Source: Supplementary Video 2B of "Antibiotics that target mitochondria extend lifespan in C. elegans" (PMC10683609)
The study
The authors give young adult worms compounds that act on mitochondria or metabolism (doxycycline, azithromycin, DPI, vitamin C), alone or combined, and assess survival, pharyngeal pumping, body movement, lipofuscin autofluorescence and ATP.

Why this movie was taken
It belongs to a four-video set (2A-2D) comparing untreated control, 1 µM doxycycline plus 1 µM azithromycin, 250 µM vitamin C alone, and all three together, recorded after 14 days of treatment (Methods say 13 days from young adult). The caption does not say which group this is; it is probably either the two-antibiotic group or vitamin C alone. One wild-type N2 worm is filmed on a solid NGM plate with FUdR (which stops eggs hatching) and heat-killed OP50 bacteria as food. Single panel, transmitted light, EVOS imaging system, no fluorescent marker. Scale bar 200 µm. Frame interval not stated; about half of the 909 frames appear to be duplicates.

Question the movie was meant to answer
How does an aged worm in this treatment group move its body, and is its pharynx pumping, and if so how fast?

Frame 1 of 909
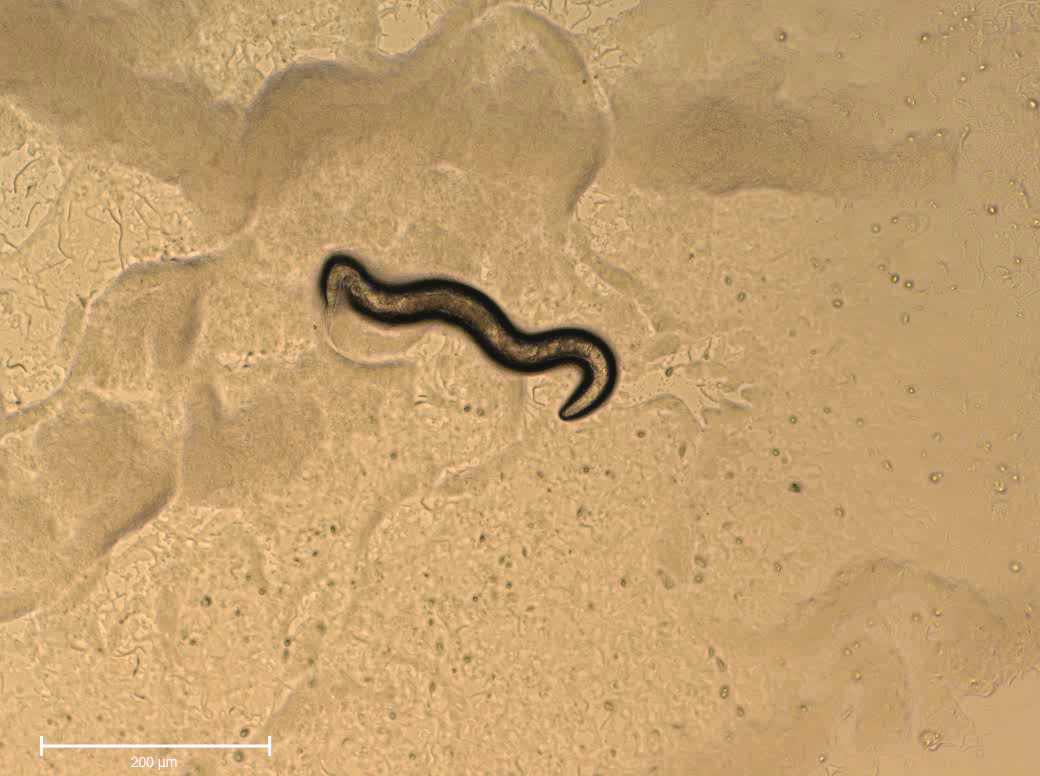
The system is one C. elegans adult lying on a bacterial lawn. Such a worm crawls when motor neurons of the ventral cord excite body-wall muscle on one side while GABA neurons relax the other, so bends travel along the body and push against the agar. Its pharynx, a separate muscular tube in the head, pumps in and grinds bacteria for the gut; its rhythm arises in the muscle but needs acetylcholine from neurons [PMC4791602]. Both muscles depend on mitochondrial ATP and both normally decline with age, so the movie probes how much function remains after about two weeks on a mitochondria- or metabolism-targeting treatment.

The body holds an S-shaped posture with alternating bends, deepest near the two ends, so body-wall muscle on both sides can still shape it, though one frame cannot show whether it is moving. The blunt end is probably the head; the opposite end narrows to a fine tip, as a tail does, and continues into a curved groove in the lawn, suggesting earlier forward crawling. The granular interior is mostly intestine, and the grinder of the pharynx is not resolved, so pumping cannot be judged yet. By the scale bar the worm is only about 0.4 mm long, far below the usual 1 mm. Its companions filmed with the same bar (2A, 2C and 2D) measure about 0.45-0.65 mm, so the bar may be off, but this animal is also truly short, although nearly as wide as the longest of them.

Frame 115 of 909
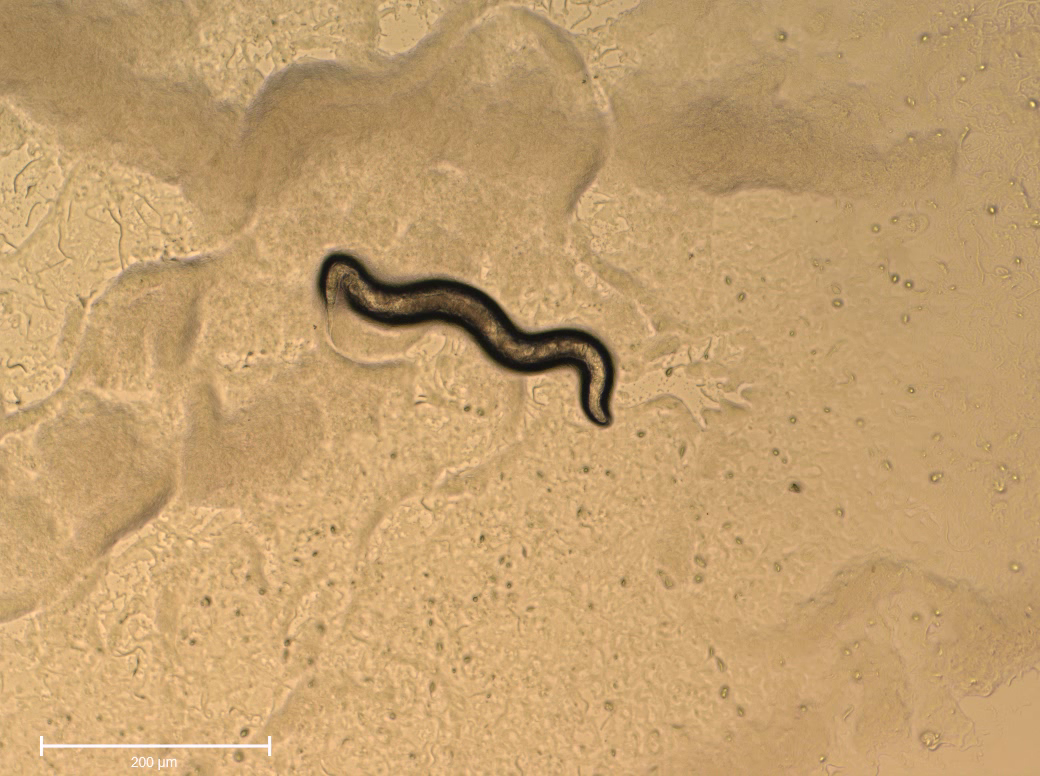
The worm is moving its head without crawling: the head and neck swing from a deep bend to one side, through nearly straight, to a slight bend the other way at the tip, while the midbody and tail hold their posture and place on the lawn. The swing is slow at first, then faster after about frame 77. Muscle on the formerly shortened side must have relaxed, and the reversed curve near the tip suggests active contraction of the opposite side, not just elastic recoil.

In *C. elegans*, head and neck muscles have their own motor neurons, including SMD and RMD, so the head can search while the ventral cord circuit sends no wave backward. This could be feeding-site dwelling or age-related loss of propulsion; this interval cannot separate them. The mobility of the blunt end strengthens its identification as the head. Pharyngeal pumping remains unresolved.

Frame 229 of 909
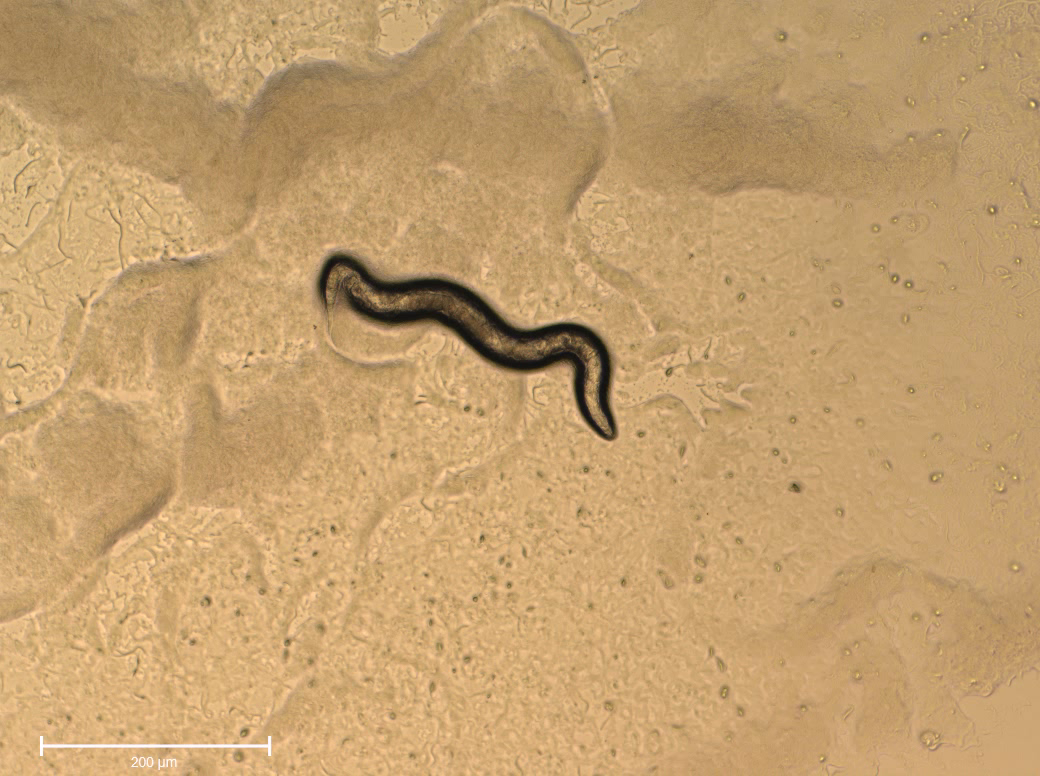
The worm is now creeping forward while its head bend grows back into the neck. The curve that was just beginning near the tip takes in much of the neck. Behind it, granules inside the neck and midbody slide forward along the body's own track by about 1.5-2% of body length, through a neck turn that stays nearly in place on the lawn. Seen from the body, that turn therefore moves tailward, while the midbody wave flattens. The head tip advances about 3% of body length, mostly before about frame 172, then slows.

A bend passing tailward while the body moves forward is the expected pattern of forward drive. In *C. elegans*, B-type motor neurons of the ventral cord couple anterior bending to the bending behind it by proprioception [PMC8560089]. That coupling is probably still working here, at least anteriorly, and is producing some thrust. The movement is very small and the hooked tail has not yet followed, so this is a slow creep, not full crawling. Pharyngeal pumping cannot be resolved.

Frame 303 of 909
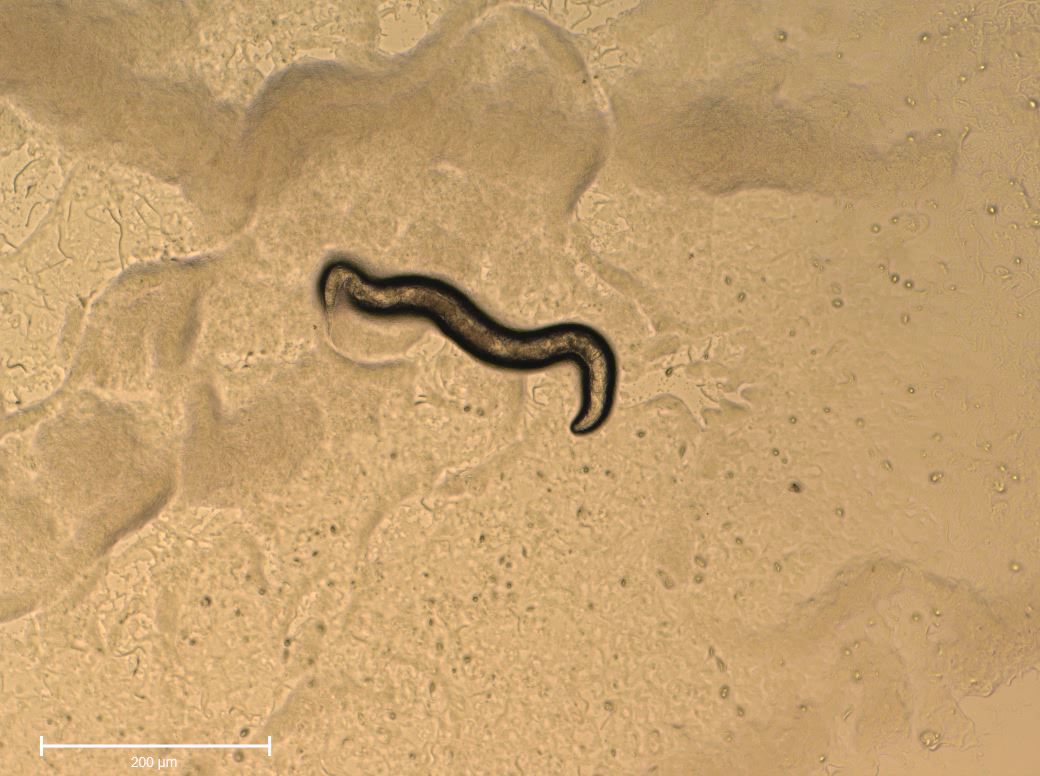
The worm has switched its head back to the opposite side, so it is still making alternating head bends, while its trunk inches forward. The head barely moves until about frame 254, swings across quickly by about frame 266, then curls more gradually into a hook continuous with the neck curve. Muscle on the newly concave side is probably contracting as its opposite relaxes. Head circuits including SMD and RMD are known to alternate the two sides, and SMDD neurons sense the stretch of the bending head [PMC6010301], so this reversal suggests that the rhythm persists.

The head bend that had grown into the neck is erased by this switch rather than passed on. The older neck turn behind it persists, however, and the midbody advances by about 1% of body length, so forward drive is weak but not absent. The fine tail stays in its groove. Foraging on food, age or treatment could each explain such slow movement; without a control none can be blamed. No pharyngeal beat can be read.

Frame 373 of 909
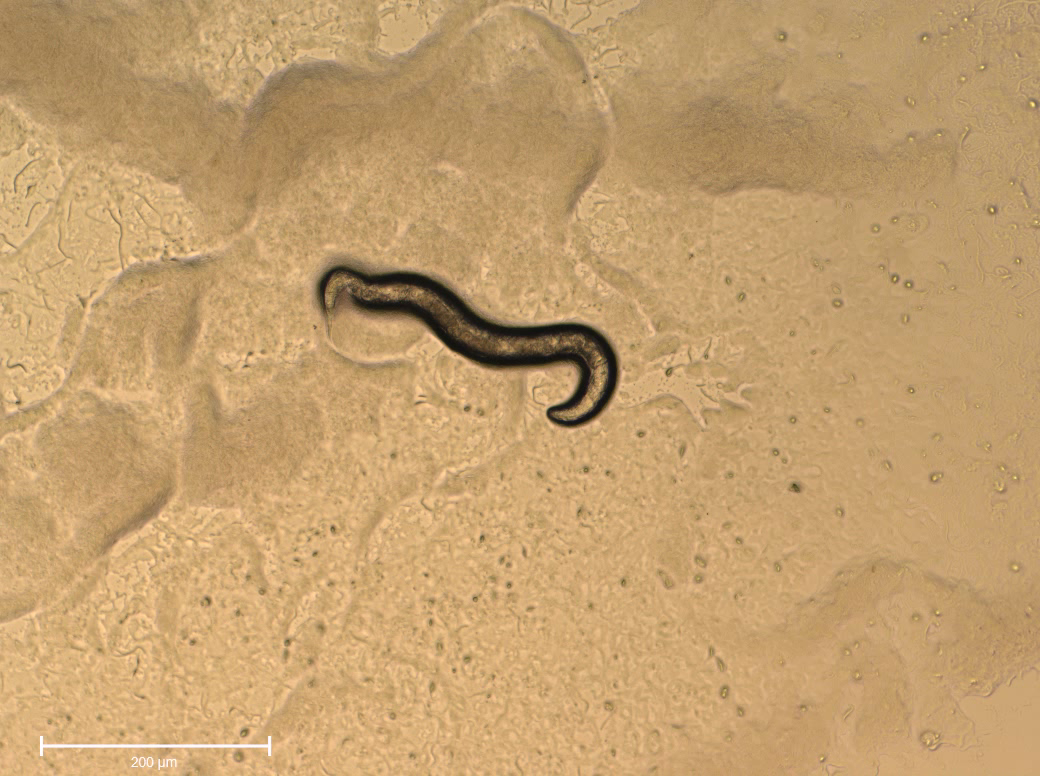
The worm is deepening the same head bend instead of reversing it, curling its head and neck steadily from a hook into a nearly semicircular arc with the tip turned back toward the midbody. Muscle on the concave side is probably still shortening while the opposite side stays relaxed. The pace is slow and even, unlike the earlier rapid swing, so this side of the head rhythm is being held for longer.

Behind the head the trunk keeps creeping forward, by about 1.5-2% of body length, through a neck turn that keeps its place on the lawn. The shallow midbody curves move tailward along the body, and the hook at the tail begins to open, while the fine tip stays in its groove. The opening hook supplies the length that lets the trunk advance without pulling the tip. This supports head-to-tail coupling that produces some thrust, although the midbody curve also slips back somewhat on the agar. A deep head curl can begin a reorienting turn in *C. elegans*, but prolonged local foraging is equally plausible. The pharynx remains unreadable, so pumping is still untested here.

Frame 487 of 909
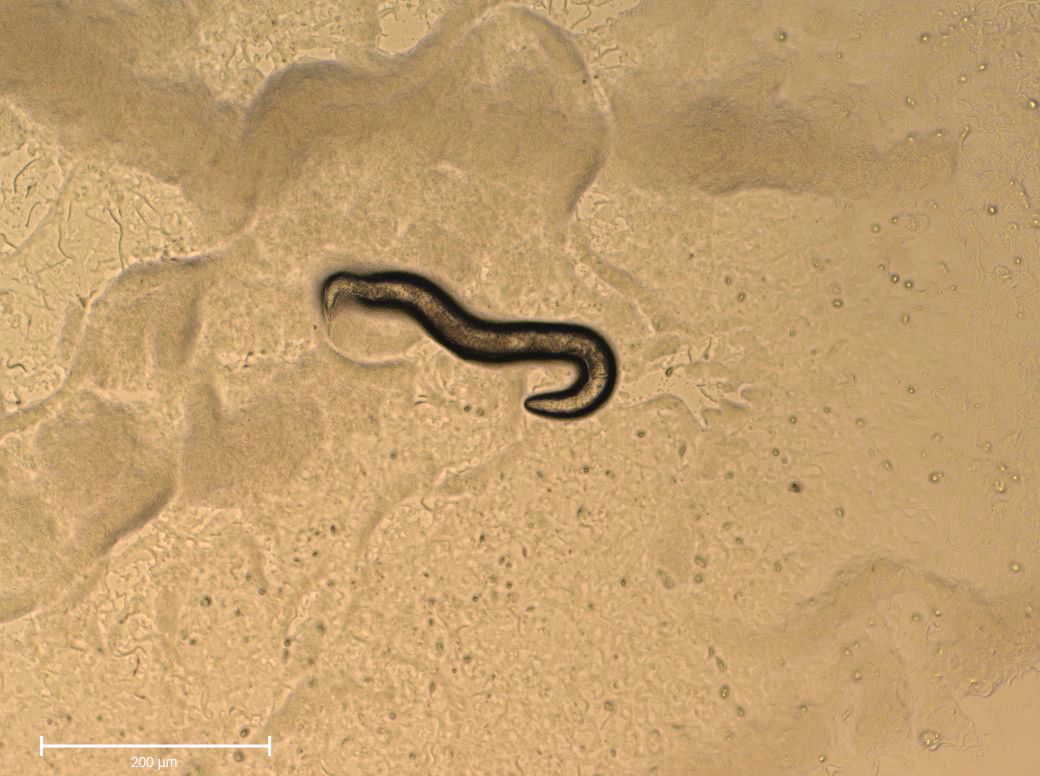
The worm is passing its held bend from the head back into the neck, and its trunk creeps forward by about 2% of body length, so head-to-tail signalling works here and moves the animal, though slowly. The curl at the head tip opens and the distal head straightens, while the neck behind it keeps a tight hairpin turn. Concave-side muscle near the tip has therefore probably relaxed as neck muscle stays shortened. The next bend, in the midbody, also shifts tailward along the body.

The neck turn is almost fixed on the lawn while tissue slides through it, so the agar gives this bend good grip. The flatter midbody bend drifts backward as well, so part of its movement is probably lost to slip. The head tip advances by about 5% of body length, partly because it uncurls. The tail hook opens further, taking up the trunk's advance, and its fine tip keeps its place. The head now points back alongside the midbody, as in an early reorienting turn, but no turn has been completed. No pharyngeal beat is resolved.

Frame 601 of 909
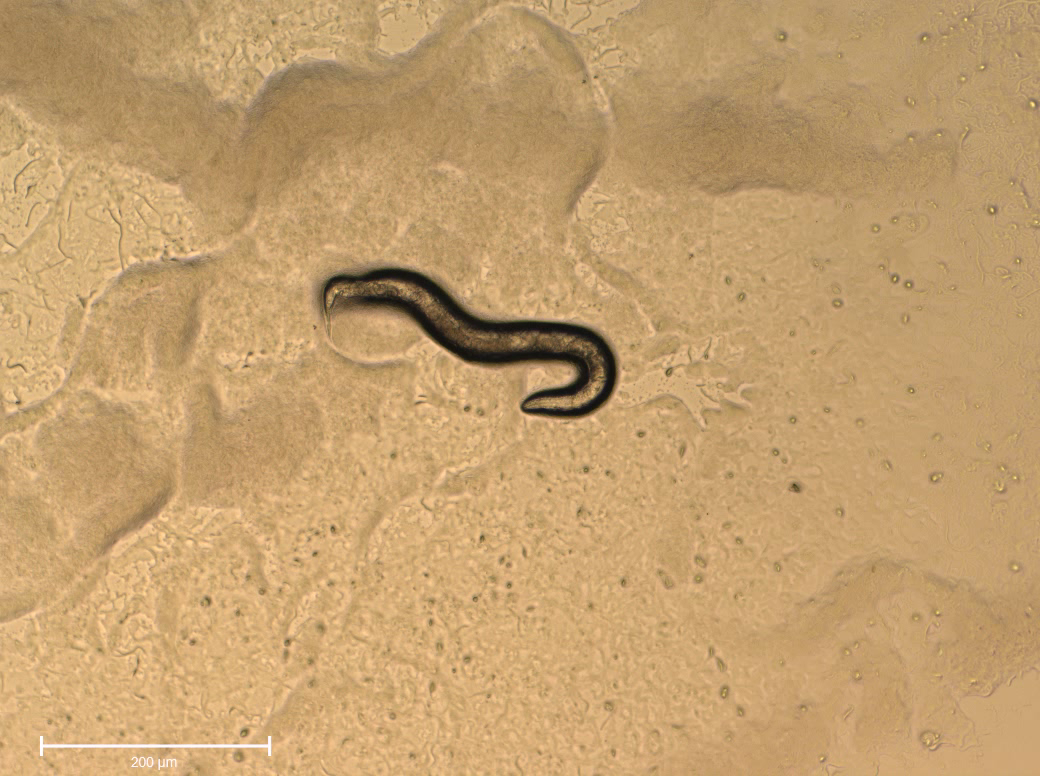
The worm is again moving its head and little else. The distal head first curls slightly further into its existing bend by about frame 525, and the tip stays near there until about frame 582. It then flicks to the opposite side by frame 601, leaving a slight reverse curve in front of the neck hairpin. Muscle on the previously concave side of the head probably relaxed while the opposite side contracted. As in the earlier swings, a long hold ends in a quick reversal, so the head circuit can still switch sides and its muscle can still move fast.

The neck hairpin, in contrast, stays almost unchanged, and the trunk advances by only about 0.5% of body length, so the creep of the last interval has nearly stalled. The posterior body reshapes only slightly, and the tail tip stays in its groove. The early turn has therefore not developed, and a foraging pause or weak propulsion remain possible. Fine lines along the distal head, probably the lumen and walls of the anterior pharynx, show no clear beat, but the grinder is not resolved.

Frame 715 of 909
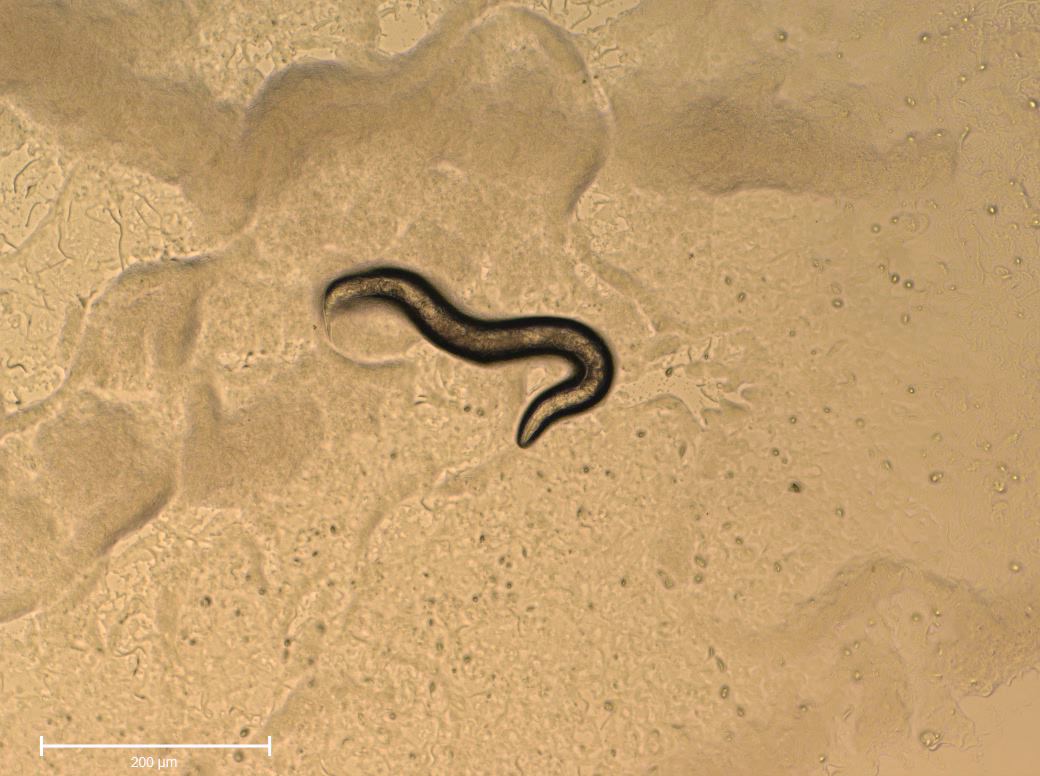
The worm is building its latest head flick into a real bend and making its largest forward creep so far. The head swings away from the midbody fastest before about frame 630, then more slowly, and the new side's curve extends from the tip into the anterior neck. From about frame 658 the head also noses forward along its new heading, by roughly 3% of body length. Muscle on the new concave side is probably shortening in sequence from tip to neck, as proprioceptive head-to-tail coupling would produce.

The trunk follows: tissue from neck to posterior body slides forward by about 2.5% of body length. The neck turn stays close to its place on the lawn, so it moves tailward along the body. The kink at the tail base rounds off as the posterior straightens, paying out the length needed while the fine tip stays in its groove. The trunk itself is not stretching, since granules along it keep their overall spacing, so this is a short stretch of slow forward locomotion. With the head now pointing away from the midbody, the possible turn I raised earlier has been abandoned. Pharyngeal pumping remains unreadable.

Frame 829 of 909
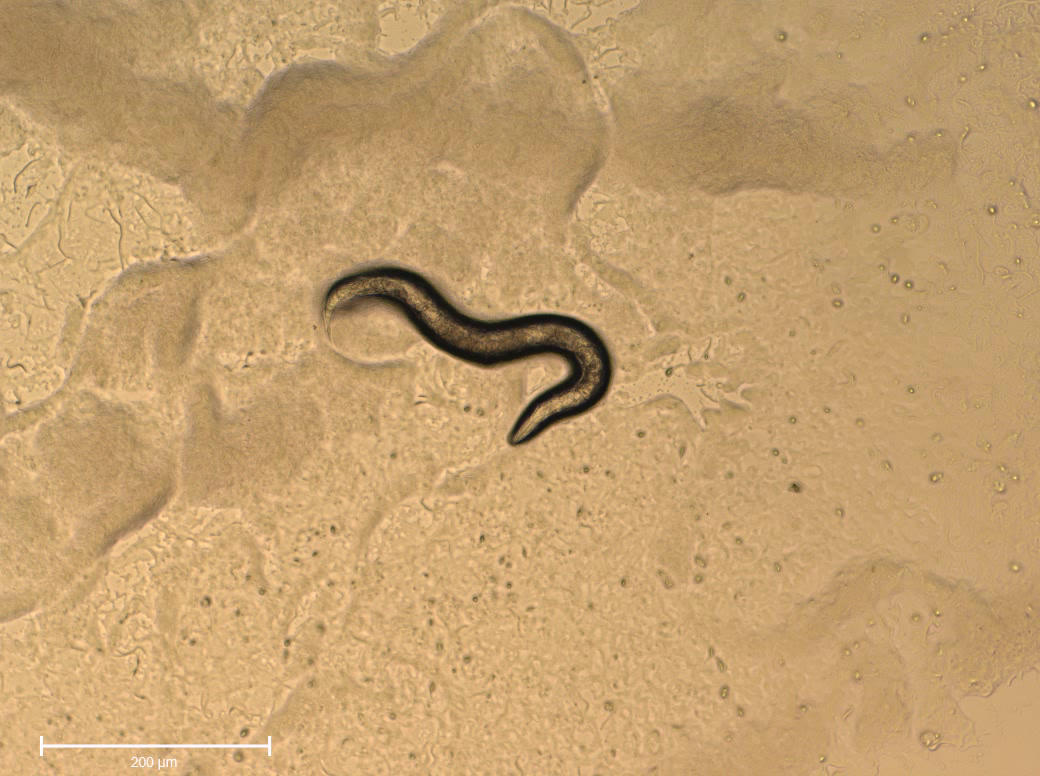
The worm has mostly paused, then begun another quick head reversal. After nosing forward by about 1-2% of body length up to about frame 772, its head holds nearly still, with the new side's curve intact, until about frame 810. By frame 829 the tip has swung back toward the midbody and the distal head has straightened. Muscle on the concave side near the tip has probably let go; no clear opposite bend has formed yet, so active contraction of the other side is only a guess. This again fits a head rhythm that switches quickly between long holds.

The forward creep of the last interval dies away: the trunk gains only about 0.5% of body length. The tight neck turn barely shifts, the midbody curve deepens only slightly, and the tail tip stays in its groove. Forward drive therefore comes in bouts rather than continuously. Quiet dwelling on food could look the same. Even while the head is still, no pharyngeal beat is resolved, which does not show that pumping has stopped.

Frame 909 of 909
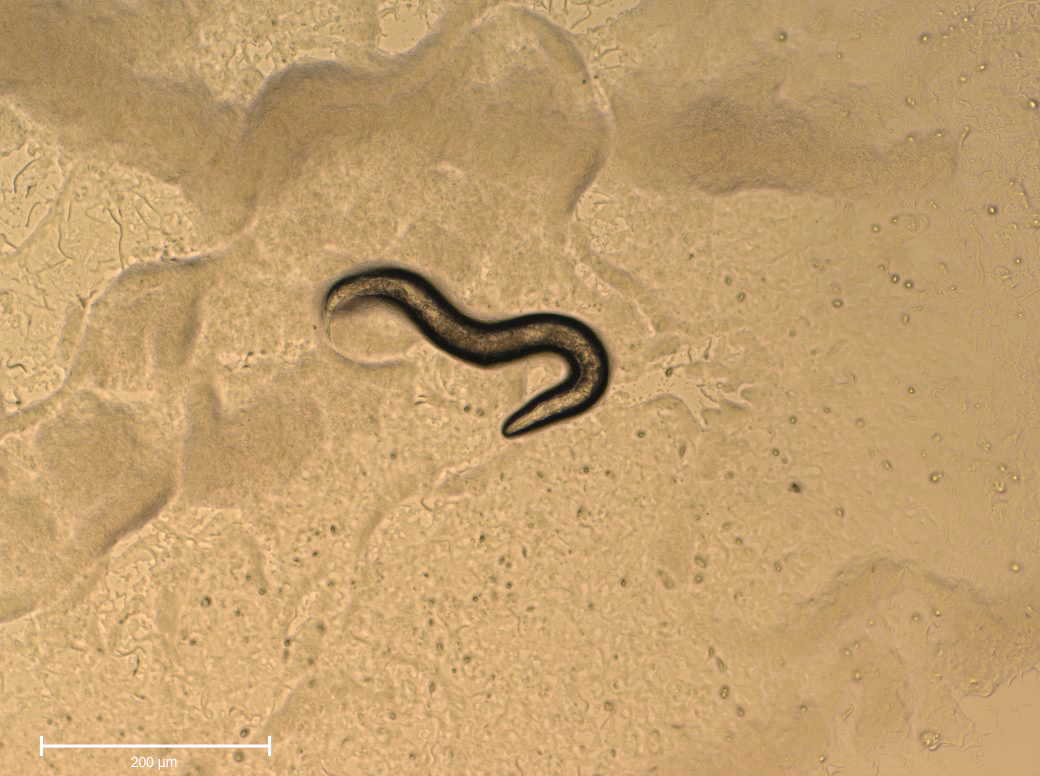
The worm finishes its head reversal, then settles into another hold. The tip keeps swinging toward the midbody until about frame 856, when the distal head curves slightly to that side, continuous with the neck turn. This modest curve supports active contraction on the midbody-facing side, which I could only guess at in the last note. By about frame 877 the head has straightened a little, probably as some of that tension eased, and it then stays nearly still to the end.

The previous head bend was erased rather than passed tailward; the neck turn and midbody keep their shape, and the trunk has stopped advancing. Over the whole movie, the worm thus keeps its head switching and creeps its trunk forward by about 9% of body length in bouts, taken up by the unfolding tail hook while the tail tip stays in its groove. It never strings these bouts into brisk crawling. Weak propulsion, age, treatment or dwelling on food could each explain this. Pharyngeal beats never become readable, so neither the presence nor the rate of pumping can be determined here.

